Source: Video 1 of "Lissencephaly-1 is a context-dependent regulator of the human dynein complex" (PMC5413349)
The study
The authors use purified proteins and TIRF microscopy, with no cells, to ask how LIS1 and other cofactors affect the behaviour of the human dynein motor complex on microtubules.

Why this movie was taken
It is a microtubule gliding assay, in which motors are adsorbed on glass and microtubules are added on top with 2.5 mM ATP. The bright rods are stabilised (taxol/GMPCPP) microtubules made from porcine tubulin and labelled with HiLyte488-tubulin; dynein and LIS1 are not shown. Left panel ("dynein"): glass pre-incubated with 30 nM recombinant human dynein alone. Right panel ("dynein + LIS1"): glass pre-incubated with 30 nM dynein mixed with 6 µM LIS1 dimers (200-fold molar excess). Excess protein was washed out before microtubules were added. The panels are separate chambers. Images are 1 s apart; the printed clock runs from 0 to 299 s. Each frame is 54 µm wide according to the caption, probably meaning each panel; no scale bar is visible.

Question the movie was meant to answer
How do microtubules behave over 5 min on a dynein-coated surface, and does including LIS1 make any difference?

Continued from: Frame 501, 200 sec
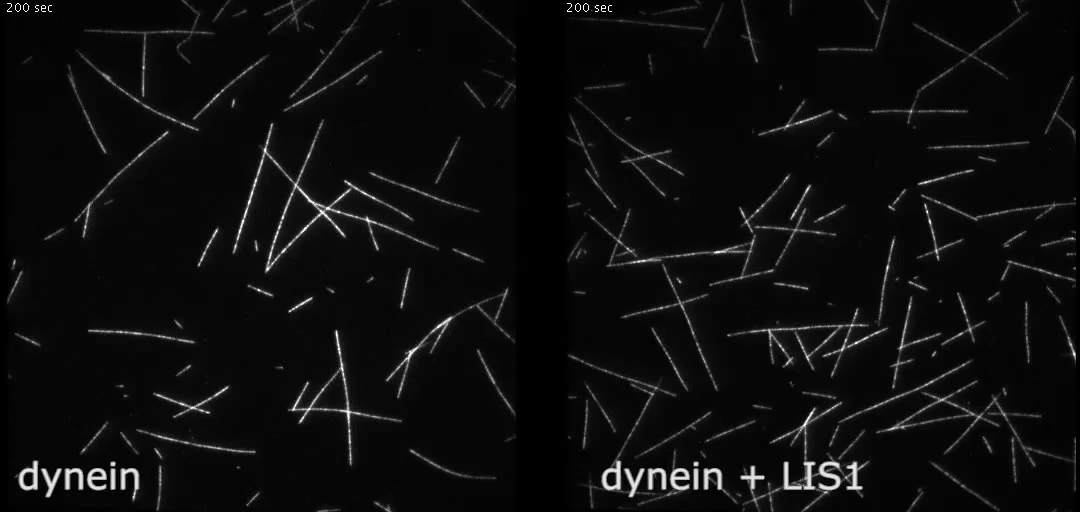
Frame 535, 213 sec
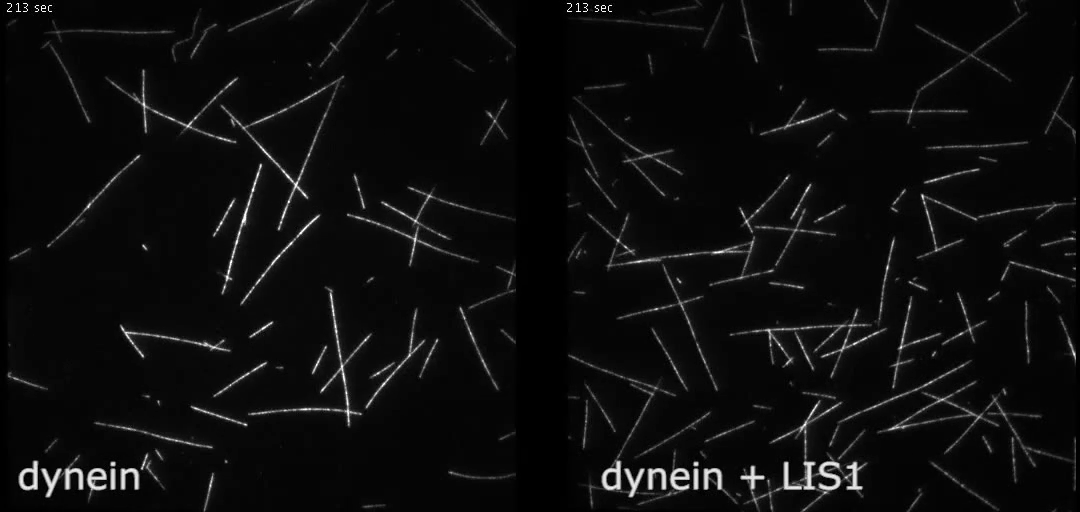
Dynein alone keeps resolving contacts by polarity. The "V" opens as one filament slides away upward and the other down and left, each by about 4.5 µm in 13 s (0.35 µm/s), so the motors sort even touching neighbours. The bundle at the right separates into individual rods. A filament about 4 µm long lands between 202 and 204 s and moves some 3.5 µm by 213 s, so freshly captured filaments still meet competent motors after three minutes.

Crossings can briefly hinder short rods. One slows at its leading end on meeting a long filament at about 209 s, and that end dims while its rear advances, probably because the tip rides up off the glass or turns along the filament. Another tiny rod moves at about 0.2 µm/s over an oppositely moving filament. Three tiny rods stay fixed, and the serpentine filament remains trapped.

With LIS1, most filaments shift under 0.5 µm and the fastest about 1 µm (0.08 µm/s), in different directions. The brake therefore persists, with weak residual stepping.

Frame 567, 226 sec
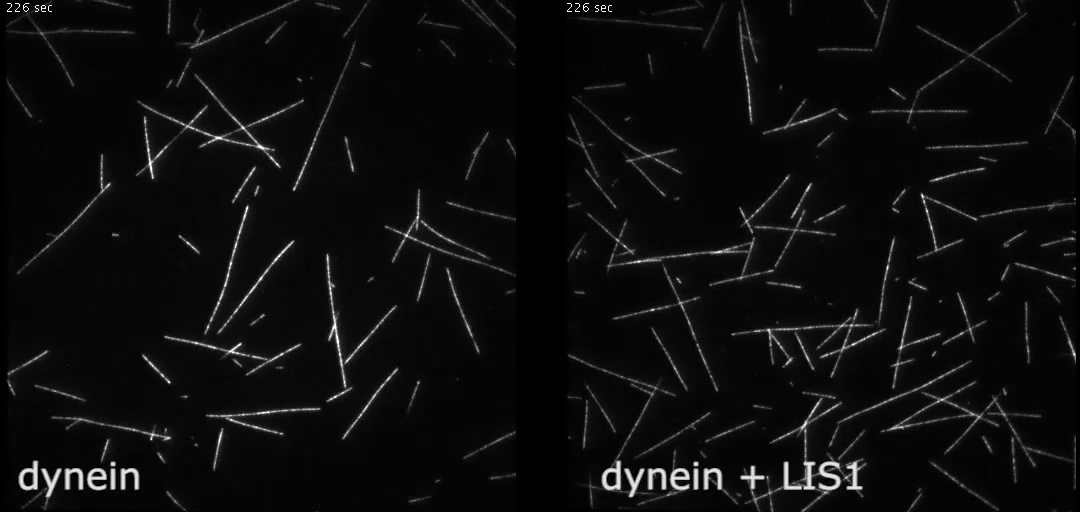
Dynein alone still takes microtubules from capture to full-speed transport within seconds. At 213 s a new filament shows only as a bright patch near a longer one. By 216 s it lies flat as a rod about 3 µm long, then slides roughly 3.4 µm in 10 s (0.34 µm/s). Another, about 4 µm long, lands by 220 s and glides about 1.7 µm in 6 s. Long filaments keep the same pace. The tiny rod riding over an oppositely moving filament passes its trailing end and separates at about 0.24 µm/s, confirming that surface motors, not the neighbour, carry it. At least two other tiny rods stay fixed. The serpentine filament stays trapped as a long neighbour slides up to it: its front end does not move, while its rear arm swings outward and by 226 s begins to fade from the glass, as if losing its motors.

With LIS1, a filament about 11–12 µm long lands by 217 s, yet shifts well under 1 µm in 9 s; most others move 0.5 µm or less. A filament this long should reach many motors, so too few contacts is an unlikely explanation; slow release or idle dynein anchors still fit.

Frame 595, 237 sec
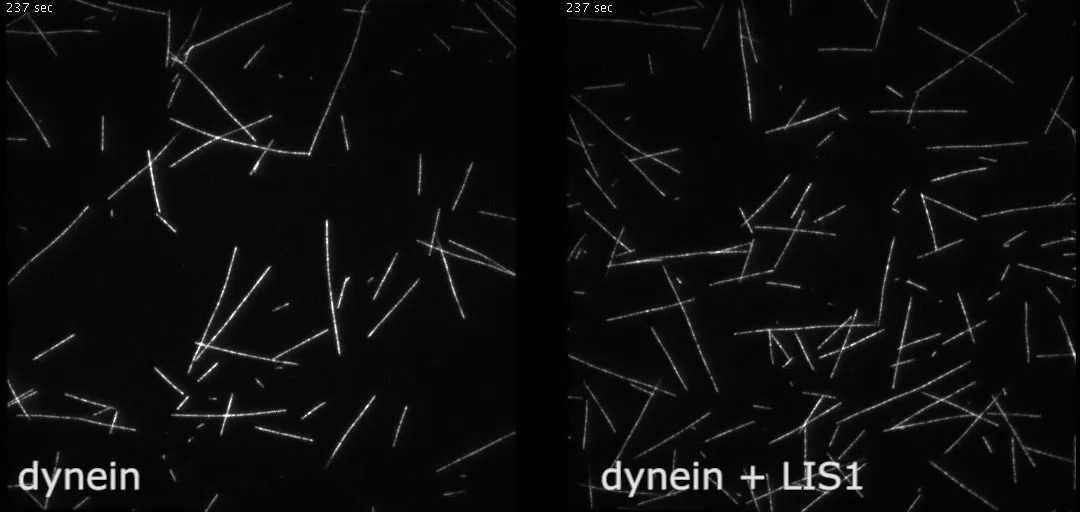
Dynein alone keeps most microtubules on polarity-set courses, but one trapped filament springs open here and another becomes trapped. The serpentine filament snaps almost straight within about 1 s (227–228 s), its rear swinging free while its front stays fixed, and then barely moves. At about 234 s the front of a long filament reaches the place where that rear lies and stops; by 237 s its front part is bending sharply as its rear keeps advancing. Contact with the parked filament or a dynein that does not release there could hold it. Elsewhere two long filaments converge as they slide across a third, each advancing about 3–4.5 µm in 11 s (0.3–0.4 µm/s) without visible bending. A short filament separates from a longer one that it lay across, then passes a tiny, almost stationary rod without dragging it along. Another rod under 1 µm swivels about 90° and travels roughly 2 µm, as expected if few motors hold it.

With LIS1, most filaments shift under 0.5 µm and one creeps about 0.7 µm, while a filament about 4 µm long appears to land near the edge. Nearly four minutes in, capture continues but transport does not recover, so the inhibition outlasts washout by minutes; slow release and idle dynein anchors remain indistinguishable.

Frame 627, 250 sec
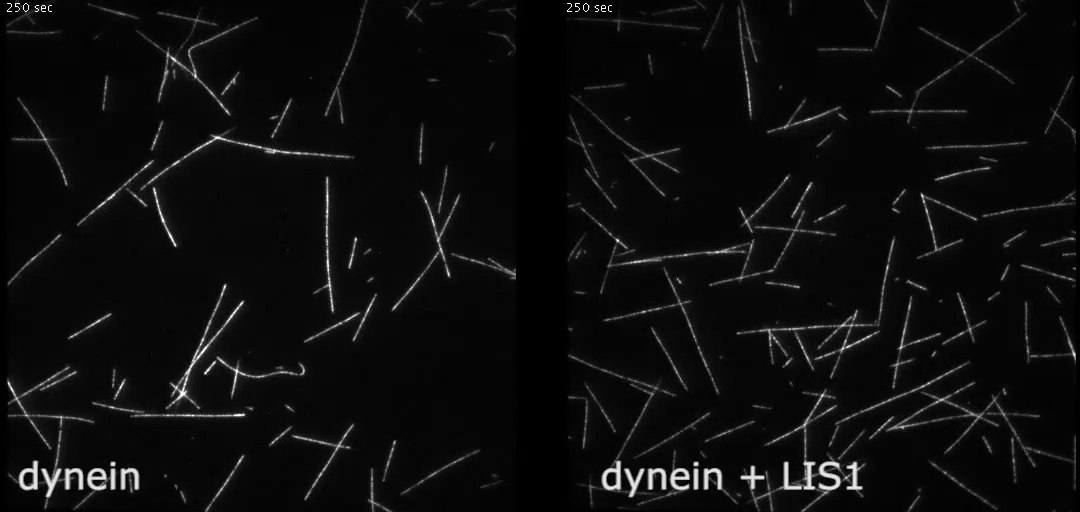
Dynein alone shows how much transport depends on continuous motor contact. Most of a filament about 11 µm long leaves the glass by 240 s, leaving only a short trailing piece beside the two converging long filaments. By 244 s it is back down at roughly its original length, but curved. Motors near its rear probably kept hold while the front swung free, so breakage is unlikely. From 244 to 250 s the rear advances about 1.5 µm while the front barely moves and curls into a hook, as if caught by a dynein that does not release. The long filament stopped beside the older parked one folds further, motors feeding its rear into a sharp bend with an arm about 3 µm long.

Neighbours still slide 4–4.6 µm in 13 s (0.3–0.35 µm/s), so these are local faults. Two filaments that met at a corner part cleanly.

With LIS1, most filaments shift under 0.5 µm and none buckles like this. One filament advances about 1.5 µm (0.12 µm/s) as its lifted front settles flat by 248 s, and a short one lands. Weak net motor output leaves little force to bend filaments.

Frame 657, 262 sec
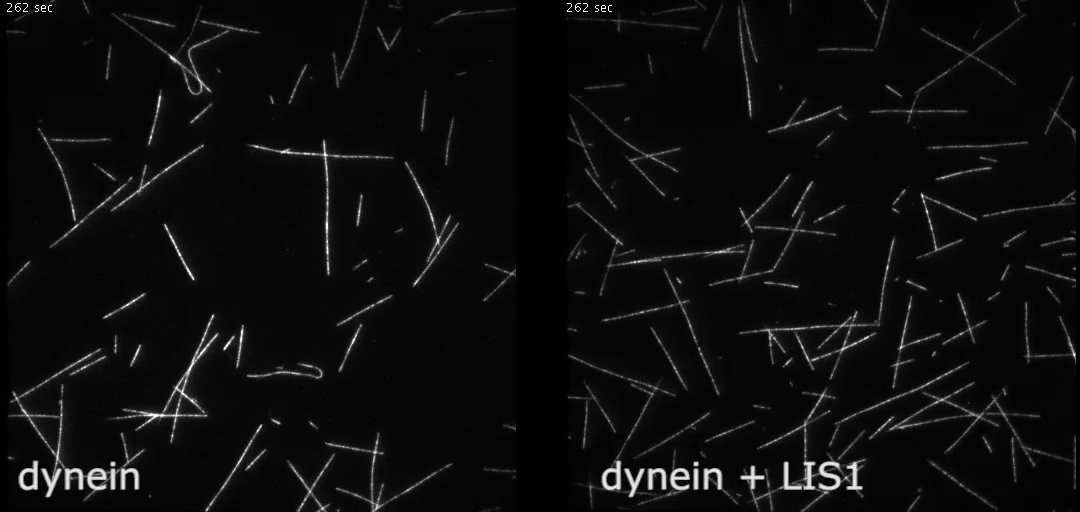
Dynein alone again turns one stuck end into a buckled microtubule. The hooked filament becomes a hairpin with a folded-back arm about 2 µm long. Its rear advances nearly 4 µm while its tip stays almost fixed, and the bend moves about half as far as the rear, as a pinned tip predicts. This strengthens the idea that rear motors push against a front dynein that does not release. Near the top, a second, already bent filament moves its rear about 3.4 µm and curls its front into a tight loop by 262 s, so such faults recur.

Elsewhere, motors carry two long filaments across each other at right angles, each about 4 µm in 12 s (0.33–0.37 µm/s), without visible bending. A short rod crossing the hooked filament's rear clears it, so crossing alone does not cause buckling.

With LIS1, most filaments shift under 0.5 µm and one creeps about 1 µm; none buckles. Stepping remains suppressed, and tethering is still not excluded.

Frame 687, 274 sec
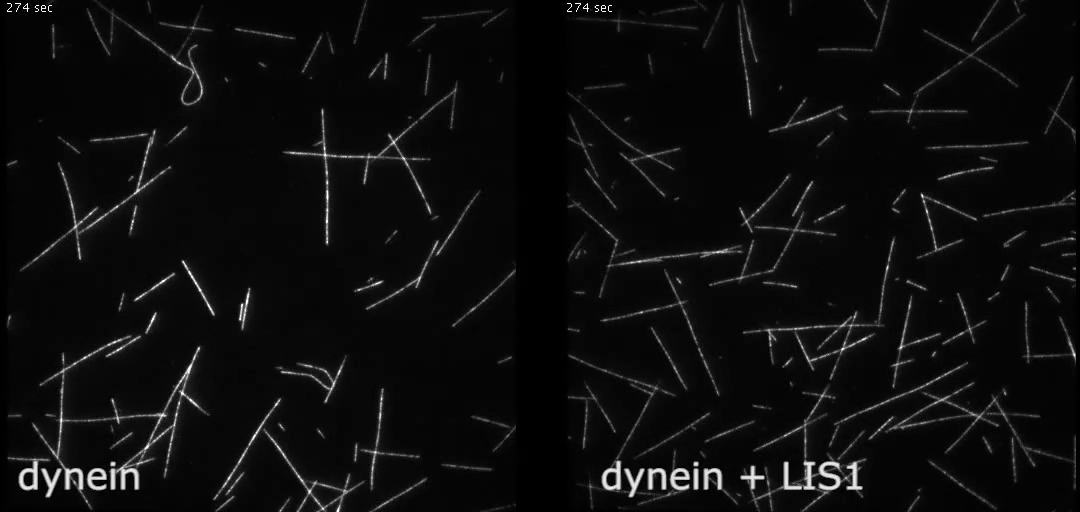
Dynein alone lets a tangled filament stay trapped while its neighbours keep moving. The hairpin's rear advances about 3.4 µm and its bend about 2 µm, while the folded tip moves much less. Motors therefore still push against a hold near the front. A rod sliding at full pace reaches the bend and is crossing it by 274 s. The upper loop opens into a teardrop about 2 µm wide without visibly escaping.

A rod about 1.5 µm long runs into a longer filament travelling the same way, crosses it, then swings parallel and continues at about 0.3 µm/s. Few motors probably hold it, so its neighbour can steer it. A spot at 264 s becomes a flat rod about 3 µm long by 266 s, then slides 2.6 µm in 8 s. A long filament is laid down between 272 and 274 s, about 11 µm of it visible by then.

With LIS1, most filaments shift under 0.5 µm without buckling, but one rod about 5 µm long, its front apparently off the glass, slides about 1.6 µm, mostly within a few seconds. Some dyneins there can thus still step. The brake otherwise persists beyond 4.5 min, by slow release or idle anchors.

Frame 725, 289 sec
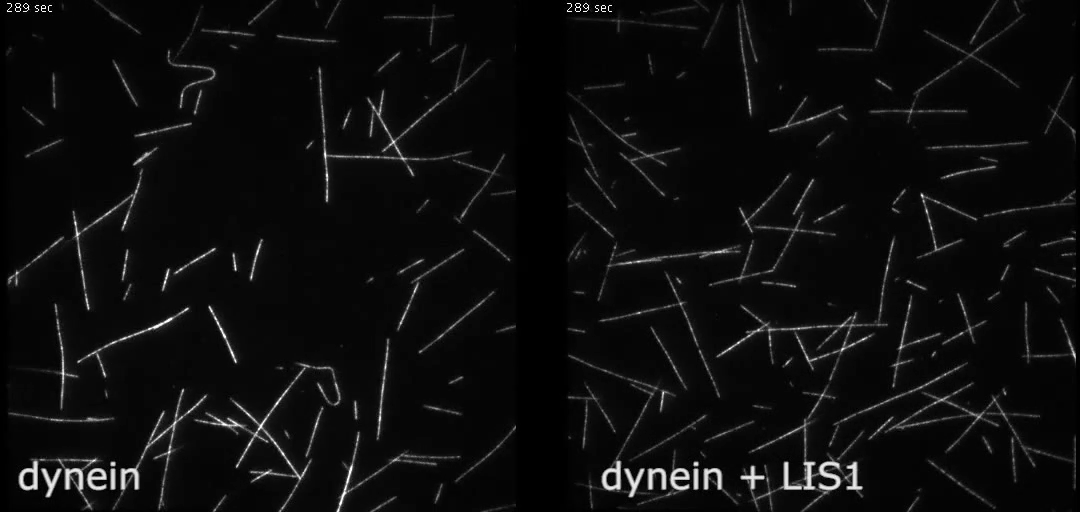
Dynein alone now breaks a microtubule that its own motors bent. The teardrop in the upper looped filament stays closed to about 285 s, then a sharp kink forms in it at 286–288 s. By 289 s the filament has parted at the kink: a straight trailing piece about 2.4 µm long starts to slide away alone, leaving the rest as an open S. Motors pushing the rear toward a front that does not release probably concentrated the bending there. In kinesin gliding assays, over 95% of breaks likewise follow strong bending after the leading tip sticks [PMC9719553].

The hairpin's front tip stays fixed, while its rear advances about 4 µm and pushes the bend further along, so its hold persists. Neighbours still slide 4.4–5.5 µm in 15 s (0.3–0.37 µm/s), and two rods lying side by side separate by 280 s.

With LIS1, a short filament appears by 280 s and one about 6 µm long by 287 s; the longer one barely moves in its first 2 s. The rod that slid earlier settles flat by 281 s and then stays put. Most others shift under 0.5 µm without buckling. Surface-bound motors still capture microtubules but do not recover transport, favouring a lasting brake.

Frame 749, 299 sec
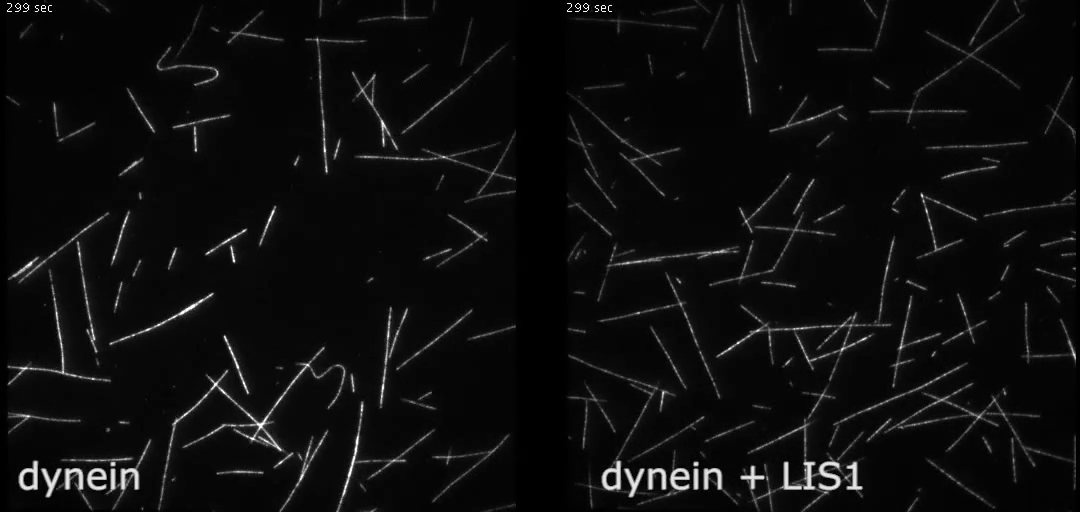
Dynein alone ends the movie still driving transport at its initial pace: long filaments slide 3.1–3.5 µm in 10 s (0.31–0.35 µm/s), so the motors and ATP have lasted five minutes. A filament held only near its front at 289 s lies flat by 291 s and advances with the rest. A rod about 1 µm long parts from a longer filament moving the opposite way, again set by its own polarity. The piece broken from the looped filament glides about 3 µm in 8 s and crosses a longer filament, so it remains a good track. Motors feed the S-shaped remainder's new rear end about 3 µm along its curve, and the hairpin opens into a wave as its rear rounds the bend. The front ends of both, and of the older parked filament, hardly move. Their holds therefore outlast the bending they cause, which suggests lasting anchors such as inactive dyneins rather than brief motor pauses.

With LIS1, most filaments still shift under 0.5 µm without buckling. LIS1 pre-incubation therefore leaves capture intact but strongly suppresses gliding, probably through slow motor release. This movie tests surface-bound dynein at high LIS1 excess; it cannot show how LIS1 affects dynein assembled with dynactin and an adaptor.

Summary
Dynein on glass captures microtubules. Its AAA+ rings use ATP to drive stepping, which should push each filament plus end first, although polarity is unmarked. With dynein alone, gliding is clear by 24 s and stays near 0.3 µm/s (median 0.33 early, 0.30 late) to 299 s. Long and many short filaments move at similar speeds, and oppositely heading neighbours pass each other (45–84 s), so filament polarity, not the surface, sets direction. Newly captured filaments glide within seconds (73–84 s and later). Some very short rods stall or swivel. Three filaments buckle when their fronts appear pinned (from about 136, 235 and 247 s). All three fronts stay held to the end; the first filament springs straight at 228 s but stays parked, and the second breaks at a kink by 289 s.

With LIS1, filaments also land throughout, but most then barely move (median about 0.01 µm/s, under 0.5 µm per 10–20 s interval), while a few creep at up to about 0.15 µm/s. Transport does not recover, and no obvious buckling appears. Retained LIS1 probably slows dynein's stepping and release, but the movie does not show this mechanism.

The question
Dynein alone transports microtubules continuously for five minutes, whereas LIS1 pre-incubation leaves them captured but almost immobile. The movie answers this clearly for these two chambers: 0 and 24 s already show the contrast, and 103, 173, 237 and 299 s show it persists. With LIS1, many filaments keep nearly the same place at 0 and 299 s, while without it the field is rearranged completely. The mechanism is only partly answered. The companion control with LIS1 but no dynein shows microtubules only visiting the glass briefly, so LIS1 alone is an unlikely tether and dynein must do the holding. Slow release, reduced stepping, idle dynein anchors or different motor density could all contribute. Other studies also report that LIS1 slows gliding by immobilised dynein, yet it did not slow dynein–dynactin–BicD2 complexes [PMC5686545], so this result should not be extended to them.

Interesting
1. Pinned filaments buckle with dynein alone, and one breaks (136–299 s). Their fronts stay fixed for about 50 s to over 160 s, so a few dyneins may be long-lived anchors opposing the team. Buckling, fixed fronts and the break are clear; the cause is a guess. The second filament stopped where the first lay parked, so local obstruction is possible. Label dynein sparsely, look for motors at pinned tips, and vary surface density and blocking.

2. Residual creep with LIS1 is uneven. Three long filaments advance roughly 10–13 µm, one of them by 147 s and then hardly at all. Three filaments move fastest with their fronts off the glass and slow or stop once these settle (144, 248 and 281 s), which may mean more engaged motors brake harder. I am fairly sure of the variation, not the cause. Image labelled LIS1 with gliding, vary dynein density, titrate LIS1 and try a non-binding mutant.

3. The LIS1 surface starts with about twice the total filament length (0 s) and keeps capturing more. LIS1 may strengthen dynein's attachment, or loading may differ; confidence is low. Compare landing and detachment rates in replicates with matched dynein density.

